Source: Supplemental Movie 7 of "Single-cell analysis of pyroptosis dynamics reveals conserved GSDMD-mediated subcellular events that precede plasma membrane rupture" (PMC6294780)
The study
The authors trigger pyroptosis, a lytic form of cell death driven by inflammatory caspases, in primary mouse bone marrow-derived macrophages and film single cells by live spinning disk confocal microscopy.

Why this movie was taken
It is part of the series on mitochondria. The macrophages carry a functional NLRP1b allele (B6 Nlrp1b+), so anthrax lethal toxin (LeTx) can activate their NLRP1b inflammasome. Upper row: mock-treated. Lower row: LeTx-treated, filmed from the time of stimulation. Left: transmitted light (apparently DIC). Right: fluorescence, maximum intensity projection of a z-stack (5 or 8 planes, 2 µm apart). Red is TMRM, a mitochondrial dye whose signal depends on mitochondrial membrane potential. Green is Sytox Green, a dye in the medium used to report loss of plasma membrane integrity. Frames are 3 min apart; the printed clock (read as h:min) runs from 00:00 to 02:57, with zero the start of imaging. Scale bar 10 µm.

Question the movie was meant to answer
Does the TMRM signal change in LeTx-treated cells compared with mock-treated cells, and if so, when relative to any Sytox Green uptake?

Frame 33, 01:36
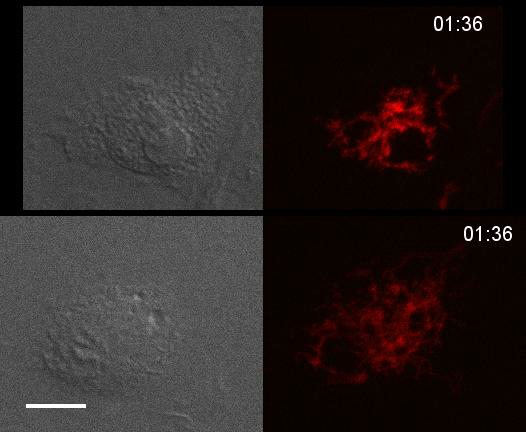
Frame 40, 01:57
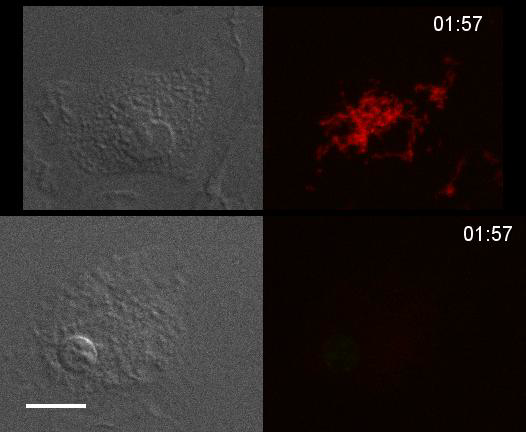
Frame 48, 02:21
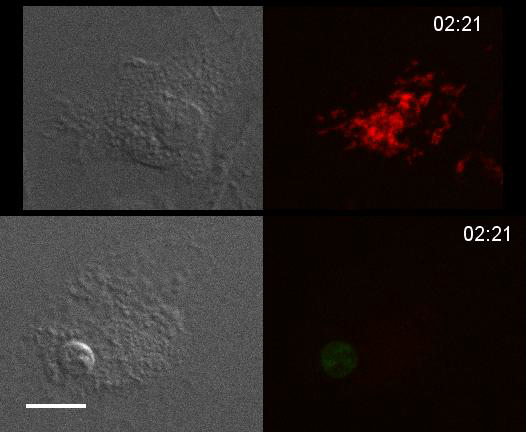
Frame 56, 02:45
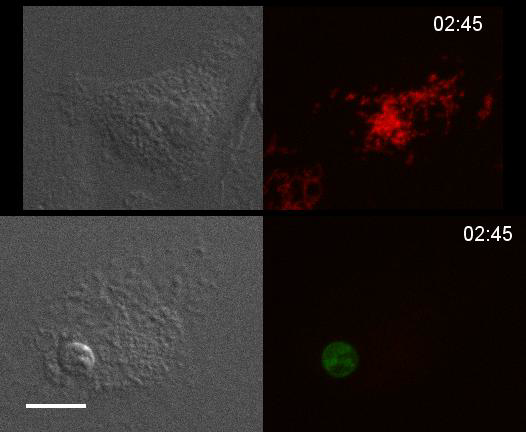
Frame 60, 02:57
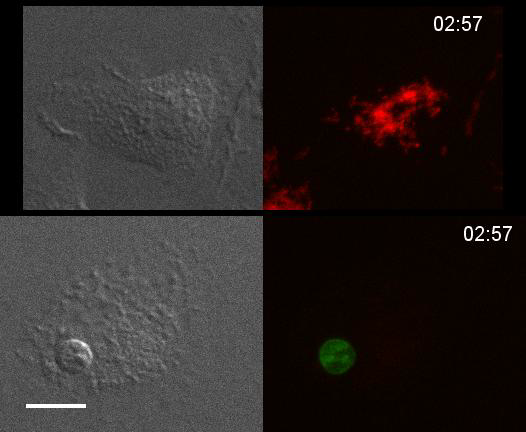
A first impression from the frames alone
Sytox Green uptake is slow and roughly sigmoidal over more than an hour. Seen: signal is faint at 01:45, rises slowly to about 02:06, climbs more clearly through 02:21-02:45 and slows without a definite plateau by 02:57. Nuclear size is stable, so condensation alone does not explain it. Known: a small dye should equilibrate within minutes through a widely open membrane. Inference: entry may be restricted by small or resealing lesions, chromatin sites may open gradually, or both. It may also mean that full membrane rupture never occurs in this window.

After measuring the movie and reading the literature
Unusually slow death-dye filling, cause undetermined
One dying macrophage filled with a green death dye over more than an hour, two to five times slower than the five other cells measured; slow dye binding explains filling over tens of minutes in general, but not why this cell lagged further.

Not tested, and decisive: how fast detergent-opened macrophages fill in the same 10 nM Sytox Green, and whether large molecules enter this cell. The cause therefore stays open.

A macrophage dying by pyroptosis admits Sytox Green, a dye that lights up on DNA. In Supplemental Movie 7 the nucleus greens very slowly. The signal is first clear at 01:45, has about 9% of its final value nine minutes later and is still rising at 02:57. It starts slowly, speeds up about 2.3-fold and slows slightly. Duplicated frames, saturation, illumination drift and focus do not explain the slowness. A display power law of about 1.5 would remove nearly all the early lag but leave 5%-to-50% filling at 34 min. The slowness is solid; the sigmoid shape is not.

This is one cell. Gradual filling appears in 5 of 5 other movies, but 5% to 50% takes 7.6-16.6 min there, against 38 min here; 0 of 5 are as slow. Printed clocks and captions disagree for two of those movies.

The first reader assumed that a small dye equilibrates within minutes through an open membrane. That is unsafe at 10 nM. In the one two-dye movie, ethidium is at its ceiling in 4-6 min while Sytox Green in the same nucleus needs about half an hour to reach 90%; size and concentration are confounded. Triton-permeabilised cells in print also fill slowly, depending on dye concentration. So filling over tens of minutes does not by itself show restricted lesions.

Several measurements speak against stretching this to the present cell. Sytox Green in Movie 17 needs only 7.6 min from 5% to 50%. Three of six cells, including this one, accelerate, which pure supply limitation does not predict; the other three fit first-order filling. My diffusion estimate predicts filling slower than those three show. The published plots also show most cells filling faster. Growing permeability and local dye shortage are about equally likely for the excess delay (about 35% each). Resealing finds no support: the curve never pauses and the collapsed cell never recovers. Population LDH release near 95% at 180 min speaks against absent rupture in general, not in this cell.

The source plots this experiment only to +9 min (Fig. 3c, Supplemental Figs. 3, 4). Fig. 3b appears to be this cell at higher contrast. Nearest opened paper: PMC5574961. What is left is one unusually slow, possibly staged curve.

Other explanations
All for this cell's extra slowness; none was tested directly.
1. Permeability that grows over 20-25 min (about 35%). For: early lag; mid/early rate 2.3; the authors argue for increasing permeability. Against: DIC and TMRM collapse abruptly at 01:36-01:39; display non-linearity can remove the lag; the lag exceeds 2-fold in 1 of 6 cells only.
2. Dye supply or binding specific to this field or cell, e.g. dye depletion by other dead cells (about 35%). For: same dye at 10 nM; buffering by cells is documented for Hoechst. Against: the lag; neighbouring dead cells are not visible in this crop.
3. Slow opening of chromatin sites (about 10%). For: slow DNA-dye uptake even after detergent. Against: ethidium stains chromatin quickly in Movie 17 (another cell).
4. ESCRT resealing (about 5%). Against: no pause or fall, and the collapsed DIC form never recovers. Continued small-scale repair cannot be excluded.
5. Imaging, display or clock artefact for the slowness (about 10%). Against: checks. Clock/caption mismatch in 2 of the comparison movies remains.
6. Full rupture never occurs: not testable here. Population LDH release was about 95% at 180 min (Supplemental Fig. 4c), which speaks against it for most cells but not for this one.

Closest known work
PMC5574961 (opened), nearest: Sytox Green in ultrasound-porated and Triton-permeabilised tumour cells. Same: slow, concentration-dependent nuclear filling, not a direct readout of membrane permeability. Different: 1-20 µM dye, no pyroptosis.
PMC6319770 (opened): slow, heterogeneous Hoechst entry into nuclei, still slow after detergent. Different dye, no pyroptosis.
PMC8289853 (opened): two DNA dyes disagree on permeabilisation of the same dying cells. Secondary necrosis, not pyroptosis.
PMC6294780, the source (opened): short Sytox Green courses and ethidium/Sytox order.
PMC9754625, PMC12501301, PMC13345548: search openings only.
What is left as new: only one cell's longer, lagged curve, with cause unknown.

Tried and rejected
My first draft said dye supply dominates this cell's slowness; withdrawn after a check, because Movie 17's own Sytox Green curve is five times faster (7.6 against 38 min) and the lag does not fit supply limitation. First cross-movie pass discarded because TMRM contaminated the colour-difference measure; redone in checks (Movie 9's brief dip interpolated). Focus drift, duplicated frames, clipping and illumination drift rejected as the cause of slowness. Display gamma not rejected for the lag. A further literature search found nothing closer.

